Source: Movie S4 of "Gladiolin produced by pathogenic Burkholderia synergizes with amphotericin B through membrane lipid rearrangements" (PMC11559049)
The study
The authors examine gladiolin, a polyketide made by the bacterium Burkholderia gladioli, alone and together with the antifungal drug amphotericin B (AmpB, which binds the fungal sterol ergosterol), on fungi and on artificial membranes.

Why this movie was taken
It is one of a set of atomic force microscopy (AFM) time courses of a supported lipid bilayer, with no cells present. The bilayer is POPC:ergosterol (80:20) on a mica disk in buffer, about 4.2 nm thick before treatment. Here it is exposed to 10 µg/mL gladiolin plus 10 µg/mL AmpB (deoxycholate formulation); companion movies show the solvent control (DMSO) and each drug alone at 20 µg/mL. Single panel. There is no fluorescent marker: colour is surface height, darker being lower and brighter yellow higher. Black spots are areas where the bilayer did not form on the mica. The field is 5 × 5 µm; scale bar 2 µm. Treatments were followed for 120 min; no clock is printed and the exact frame times are not given.

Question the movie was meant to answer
Does the topography of the bilayer change over time with both compounds present, and if so how, when and where?

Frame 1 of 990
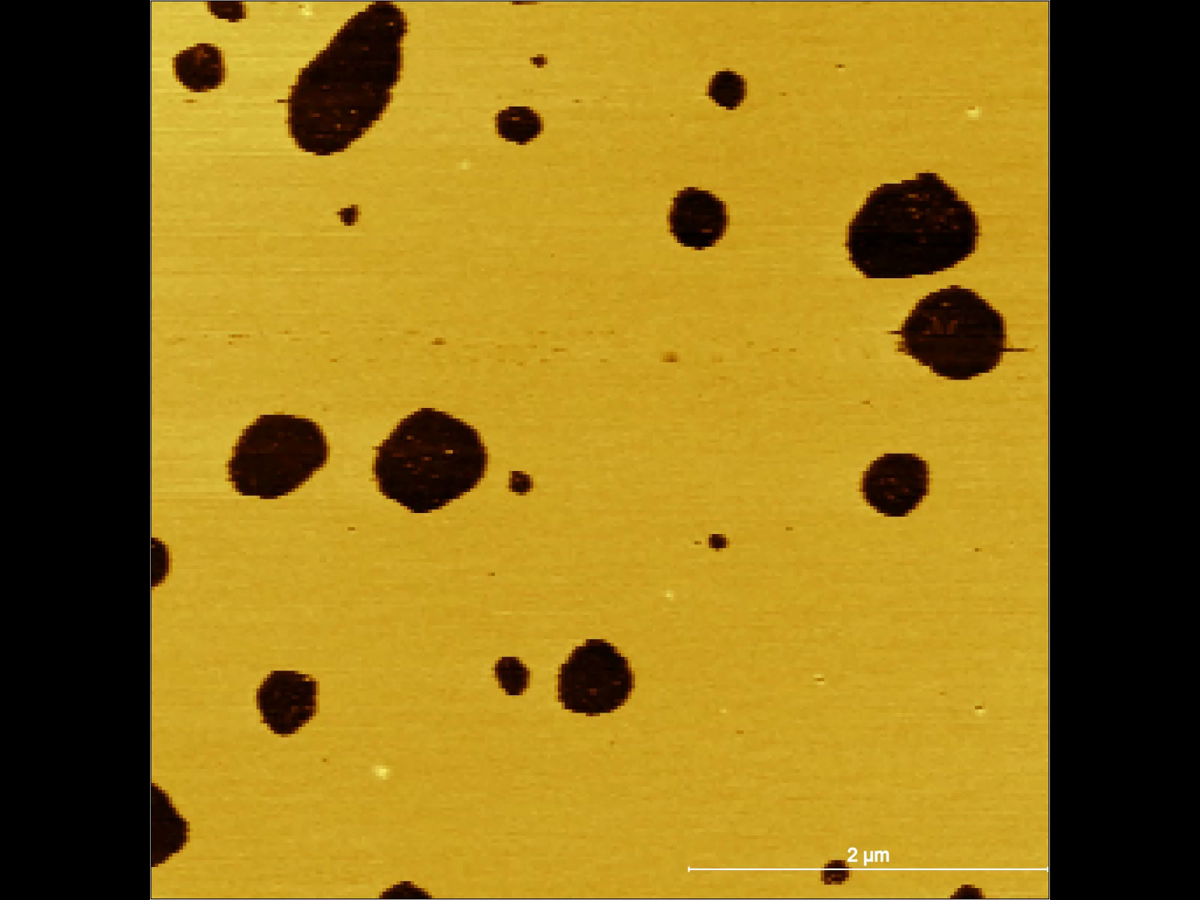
The membrane here is a minimal stand-in for the fungal plasma membrane: two leaflets of the phospholipid POPC with 20% ergosterol, resting on mica across a thin water film. POPC's kinked unsaturated chain keeps the lipids fluid, while ergosterol's rigid rings pack against the chains and order them. With no proteins, cell wall or metabolism, any change must come from the lipids, the added compounds or the deoxycholate carrying AmpB. AmpB is known to bind ergosterol, and pore formation and sterol extraction into surface aggregates have both been proposed. The experiment asks whether gladiolin and AmpB together thin, pierce, dissolve or coat this membrane.

At this point the bilayer is continuous and nearly level, with no micrometre-scale steps that would suggest separate sterol-rich and sterol-poor domains. Its gaps, from under 0.1 to nearly 1 µm across, expose mica and are mostly rounded, as expected when line tension shortens costly bilayer edges. Small specks inside them are probably lipid remnants or adsorbed material. A few raised particles and faint shallow dips, some along scan lines and so possibly tip-related, are too sparse to indicate drug action. I read this as an essentially intact starting membrane, though the frame cannot show whether the compounds have already arrived.

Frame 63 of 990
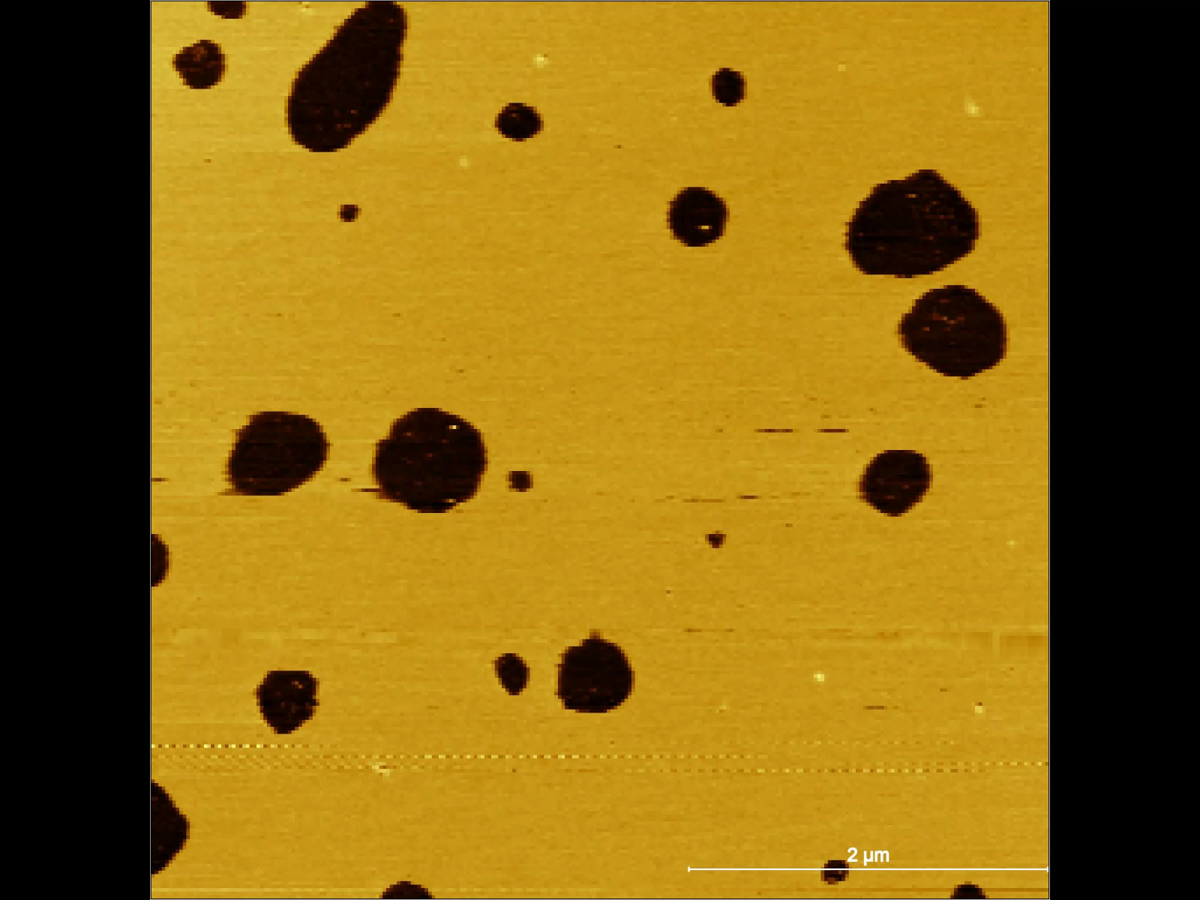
The membrane stays essentially intact over this interval: the larger gaps keep their positions and nearly their outlines, and the sheet between them shows no lasting new holes, thinned patches or network of deposits. Lipids and ergosterol are therefore not yet being removed on a scale AFM can resolve. Drug could still be binding without changing the height.

One small exception is the tiniest gap near the top of the field, which is lost as a depression and now carries a small raised spot. Fluid POPC may have flowed in and sealed it, since edge energy favours closing such small holes, or an adsorbed particle may be plugging it. A bright particle also persists inside one mid-sized gap, so some material is probably settling on exposed mica, whether lipid, drug or AmpB–deoxycholate aggregate. The short dark dashes and dotted lines follow scan lines and do not persist, suggesting tip disturbance or loosely held material rather than pores.

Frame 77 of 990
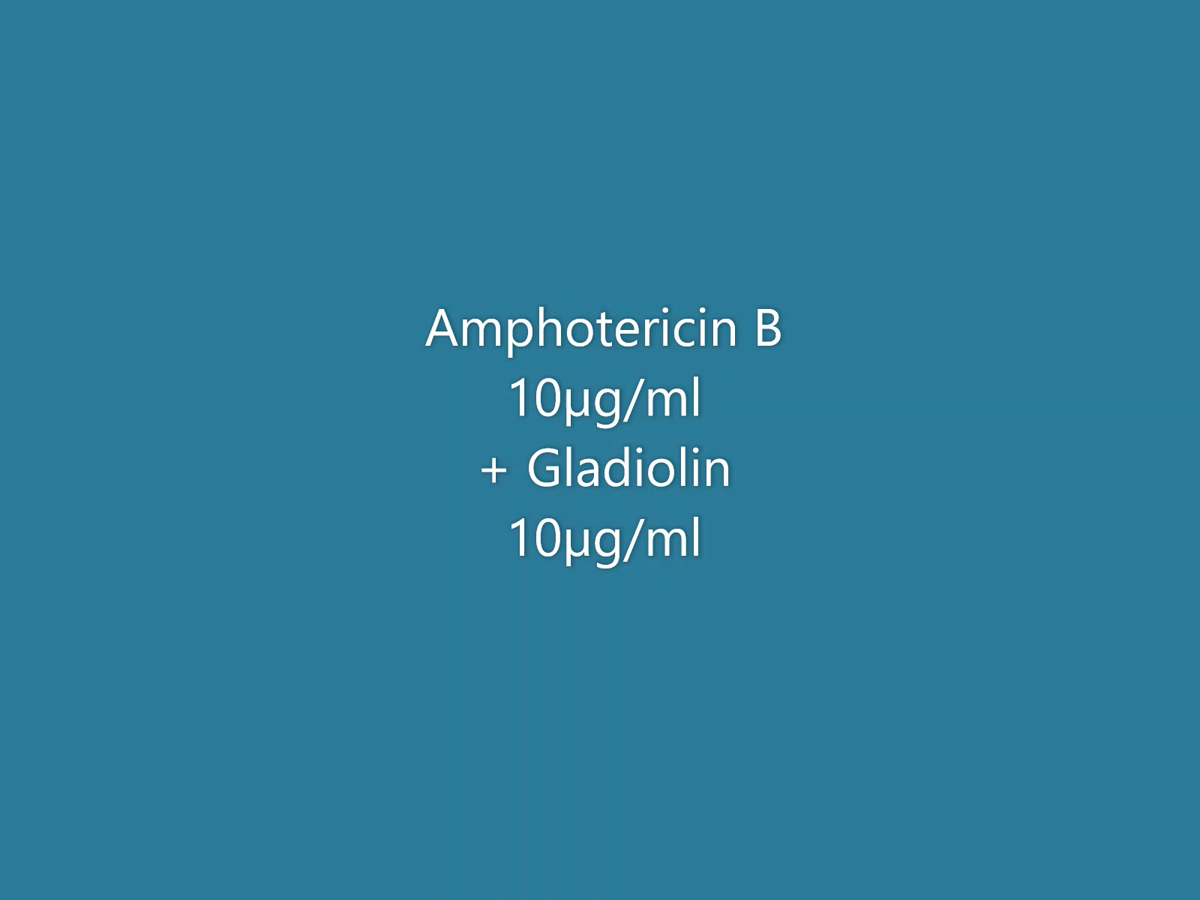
The membrane now most likely passes from its untreated state to exposure to both compounds: this title card names 10 µg/mL AmpB (about 11 µM) plus 10 µg/mL gladiolin. It shows no bilayer, so no response can be read from it, and it does not say how much time passes before the next scan.

The card's placement corrects my earlier reading: the preceding scans were probably a pre-drug baseline, so the sealing of the tiniest gap and the particle on exposed mica should not be credited to drug. They instead show how much a fluid POPC:ergosterol sheet and loose material change during scanning alone.

From here AmpB can reach the upper leaflet and bind ergosterol, while gladiolin may insert beside it or act separately. Lasting thinning, new holes, spreading gap edges or accumulating deposits beyond that baseline would suggest a treatment effect, though deoxycholate could contribute.

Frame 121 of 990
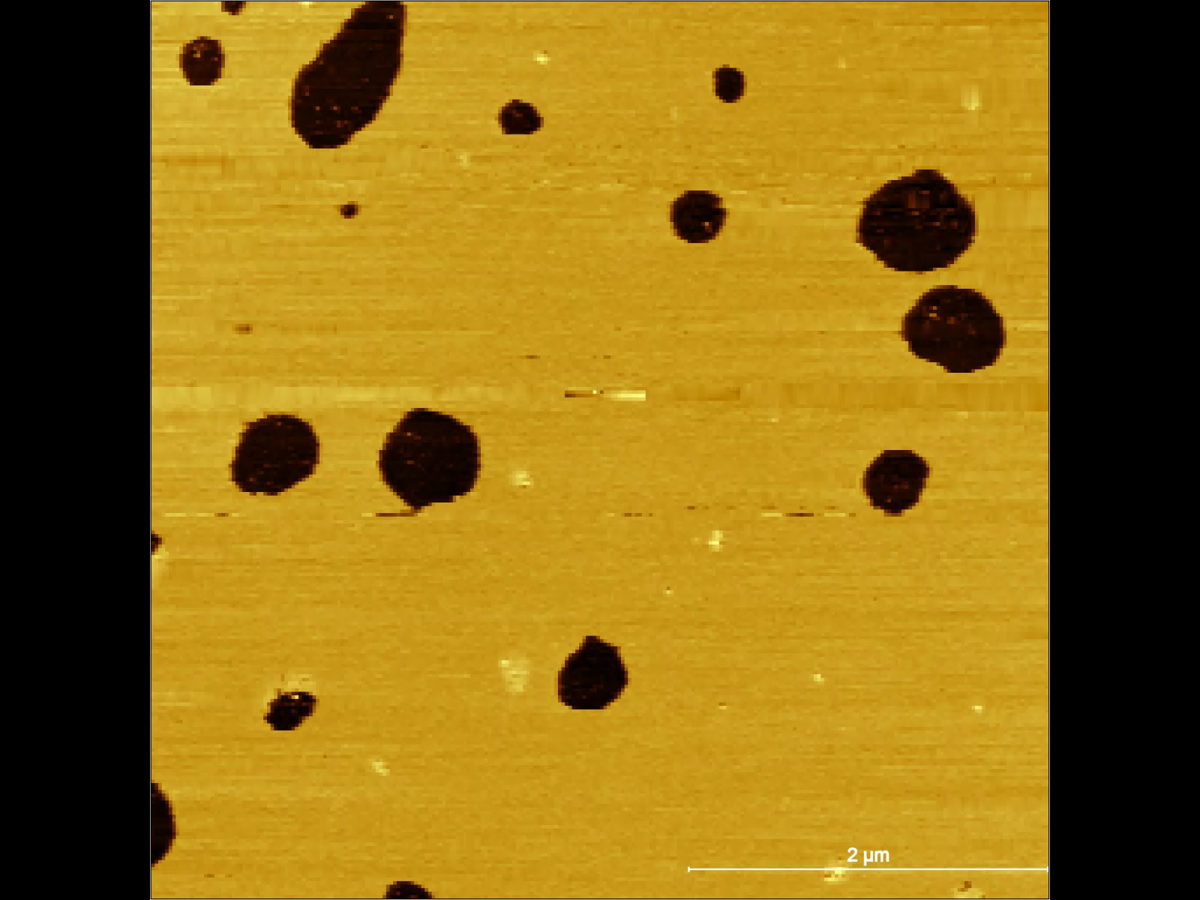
The membrane has already spread over part of its bare mica by this first scan after the title card: five small gaps present in the last baseline scan are gone, the small lower-left gap has lost about half its area, and most larger gaps are slightly smaller, so total bare area falls by roughly a sixth. Baseline scanning sealed only the tiniest gap, and the solvent-control series loses under 5% across the same step, so early drug or carrier insertion adding area is a reasonable guess. Ordinary closure during the unrecorded pause, favoured by edge tension, remains possible.

Faintly raised patches now sit on the sealed gaps inside the field, and one lines the retreating rim of the lower-left gap. They are therefore scars of closure rather than randomly scattered deposits: the sheet may have closed over material on the mica, or AmpB and sterol aggregates may have collected in newly formed membrane. The other small bright spots were mostly present in the baseline.

Elsewhere the sheet is nearly level and the remaining rims are sharp and mostly rounded, so neither dissolution nor detergent-like erosion by deoxycholate is evident. The time since drug addition is unknown.

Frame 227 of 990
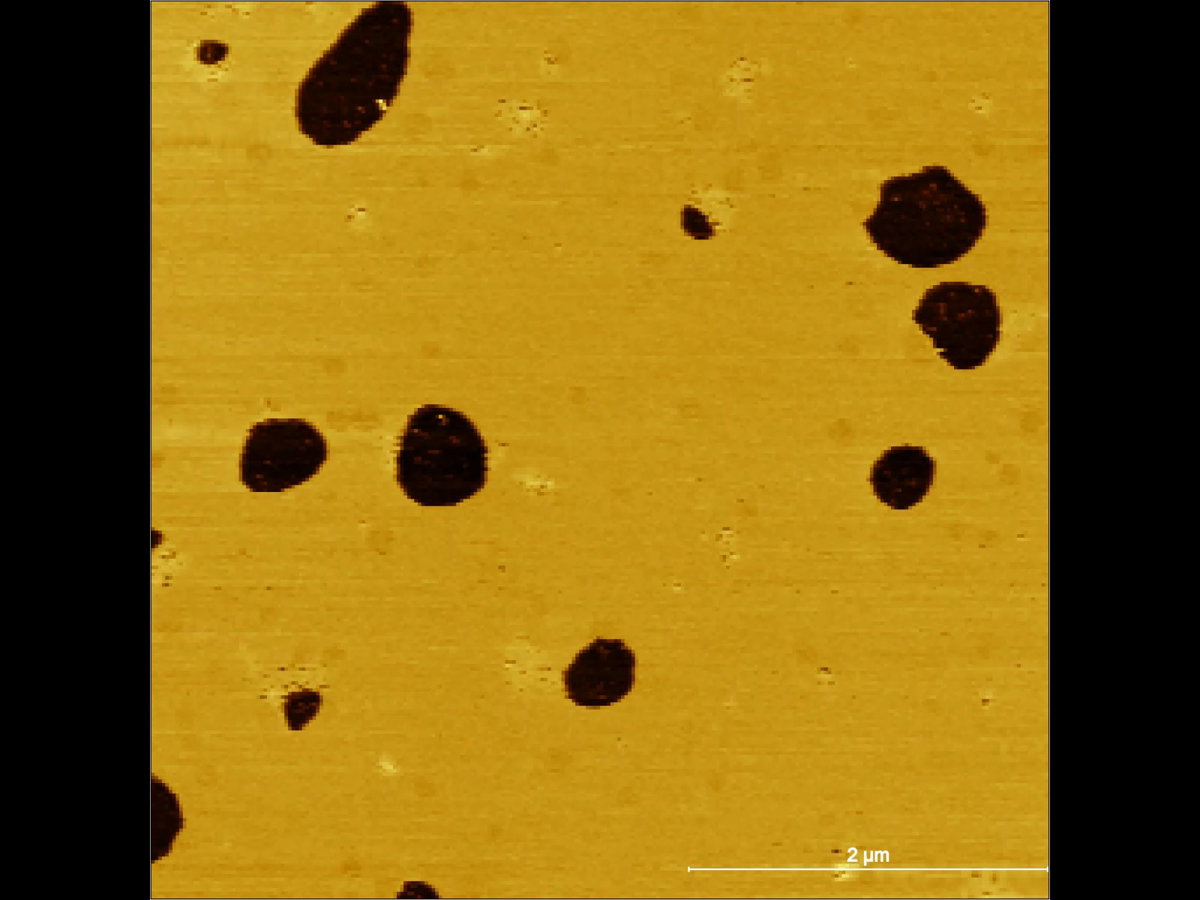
The membrane continues to spread over its bare patches while its surface becomes uneven. Three more small gaps seal one after another, then the large gaps hold nearly steady until, late in the interval, two others lose more than half their area. Baseline scanning sealed only the tiniest gap, so this probably reflects treatment. AmpB, gladiolin or deoxycholate inserting between lipids probably adds area, and edge tension favours closing small holes first. Looser packing or lipid arriving from outside the field could also contribute.

Each sealed gap again leaves a raised patch, as in the first treated scan, and one forms beside the upper-middle gap as it shrinks. Newly formed membrane is thus consistently higher than the old sheet here, either because it closed over material on the mica or because drug–lipid aggregates gathered there.

From about the sixth treated scan, faint round shallow dips appear across the sheet, far too shallow to expose mica. They may be thinner, more disordered lipid where drug has inserted or ergosterol has been sequestered. Tiny dark dots, earlier confined to a few raised patches, now pit most of them, perhaps local defects, although tip interaction with soft material could look similar.

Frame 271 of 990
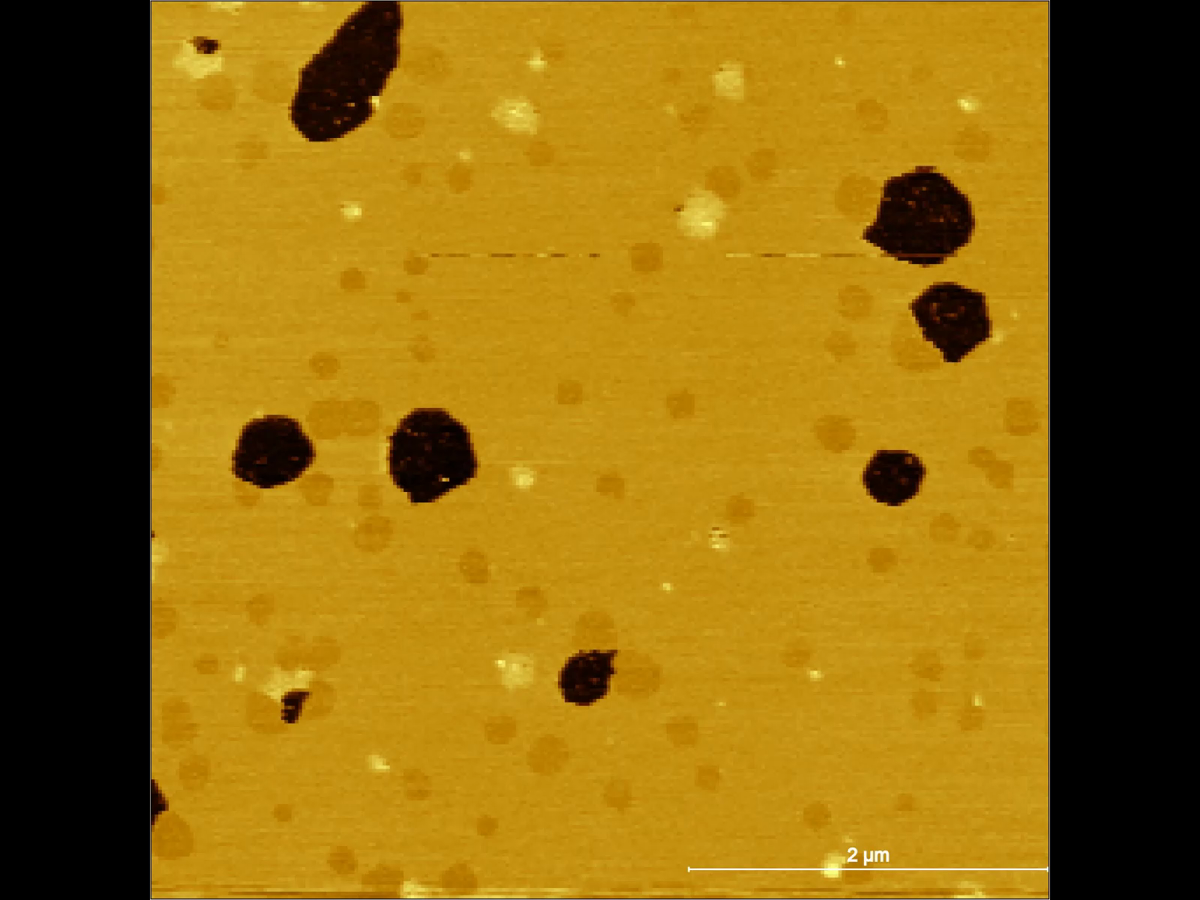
The membrane is separating laterally: the faint dips noted earlier become many distinct, shallow, round domains about 0.1–0.25 µm across. Several strengthen at sites where they were already faint, consistent with nucleation and growth, and their round outlines suggest fluid patches bounded by line tension. They remain far shallower than the mica gaps, so they are not holes through the bilayer. They are probably thinner or softer lipid altered by drug binding or local ergosterol loss; thickening of the surrounding membrane could give the same contrast.

The sheet also keeps closing its bare areas. The small gap in the upper middle shrinks almost to nothing beside a raised patch, and other small gaps narrow. Some larger rims become angular where domains touch them, as expected if the new phase changes edge energy. Neighbouring domains touch without clearly rounding into one, perhaps indicating slow merging.

The pitting of the raised patches comes and goes from scan to scan and is nearly absent in the latest one, so tip conditions clearly affect it. Real defects are not excluded: a close-up of a similar patch in the companion series with AmpB alone shows small pits, some of which recur in the next scan.

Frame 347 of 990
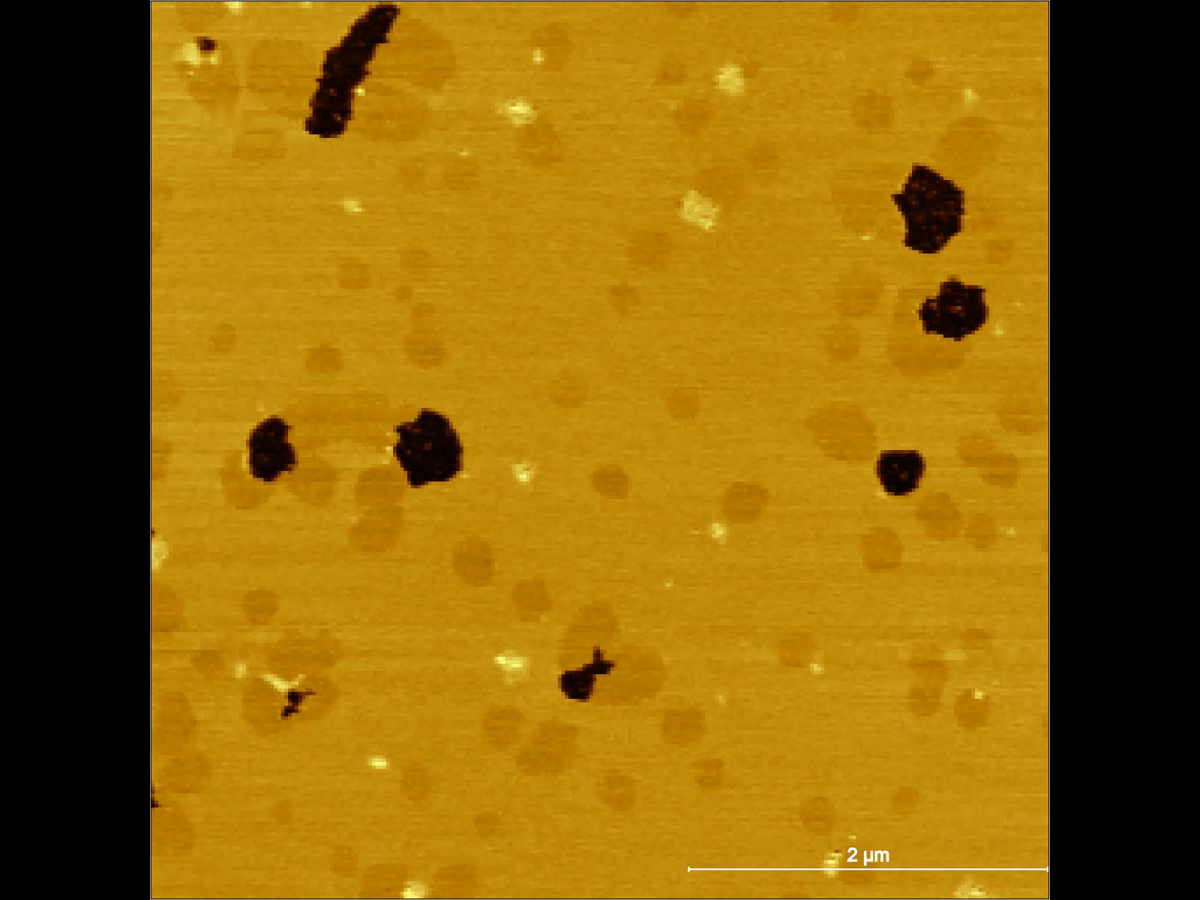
The membrane keeps expanding into its remaining gaps while the low domains grow, and the newly laid bilayer has changed character. Early closures left raised patches, but most of the area now gained from the gaps is low phase, several times its share elsewhere in the sheet. The advancing membrane is thus itself altered lipid, or low domains at the rims are what push forward. The long gap narrows to roughly 60% of its width, the gap at far left loses much of its area, and the lower central one pinches to a waist. Isolated domains gain about half in area, those bordering gaps nearly double, and the touching pair between the two left gaps becomes a band.

This link suggests that drug-altered lipid is thinner and occupies more area, through greater chain disorder or partial interdigitation. Height cannot distinguish these, and neutron work on POPC–ergosterol found that AmpB removes ergosterol and inserts without significantly changing average thickness (PMC7762259), so local thinning remains a guess. Easier drug entry at edges might also explain the faster growth there.

The rims become jagged, and one tiny gap persists while larger ones shrink, so sheet expansion probably drives much of the closure, with edges relaxing slowly. Several raised patches become smaller. No new deep holes form, which argues against dissolution at this scale.

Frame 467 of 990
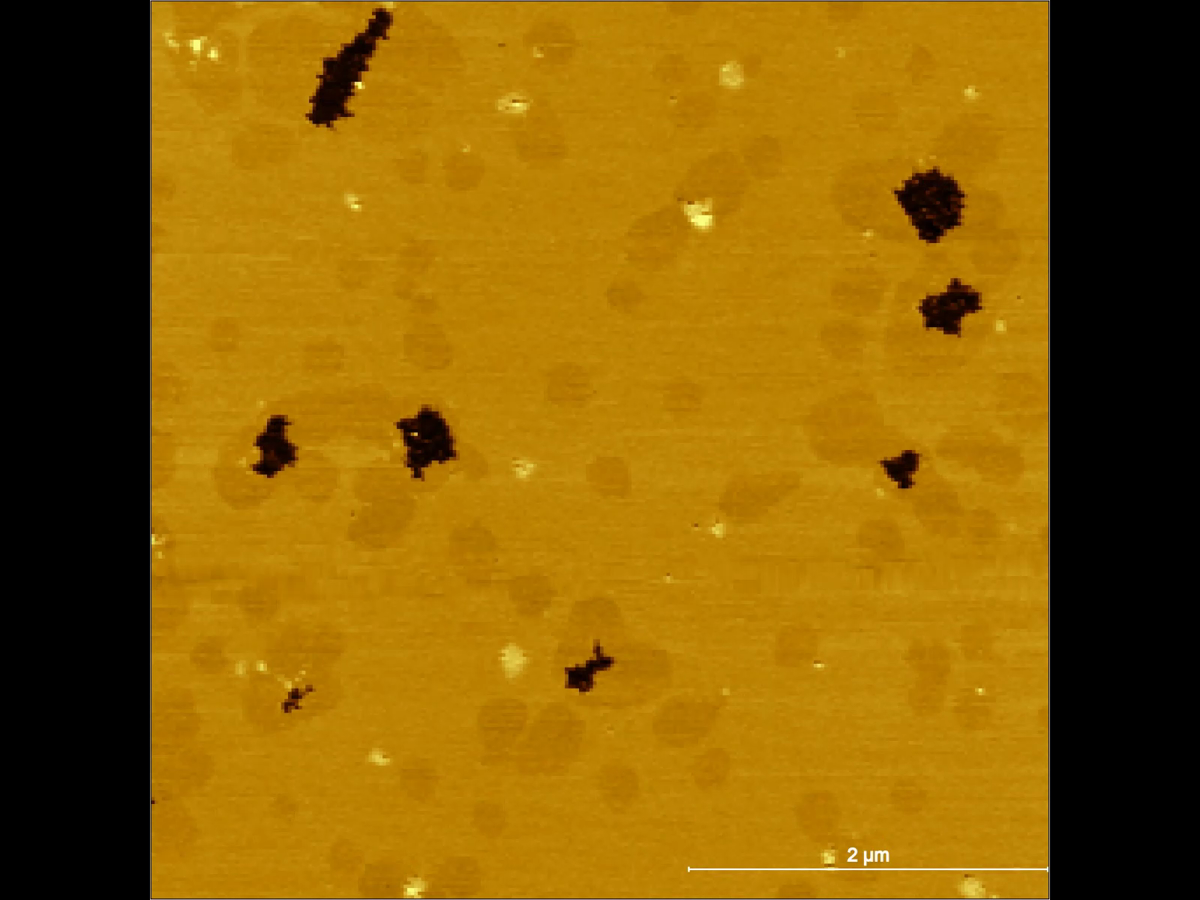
The membrane is still spreading into its gaps, but more slowly: most of the change comes early in the interval, then the outlines nearly hold. The tiny gap at upper left seals, leaving raised specks, while the lowest gap on the right contracts to a small triangle and then barely changes. The area given up by the gaps is again mostly low phase. The area gained from drug insertion is probably levelling off, or jagged, pinned rims are resisting further advance.

Low domains keep growing in both settings: isolated ones and those bordering gaps each gain roughly a third in area, so the earlier advantage at edges has faded. Growth is strongest locally, as in the two domains flanking a raised patch in the upper middle, which enlarge by more than half and elongate. That patch may supply drug or collect ergosterol from the surrounding lipid, or mark a disturbed site where drug enters easily. Domain contrast fluctuates between scans, so its present faintness need not mean recovery.

The elongated domains and spiky rims weaken my earlier reading of freely fluid patches; slow relaxation suggests stiffer lipid or low line tension. No new large holes appear, so bulk dissolution remains unsupported.

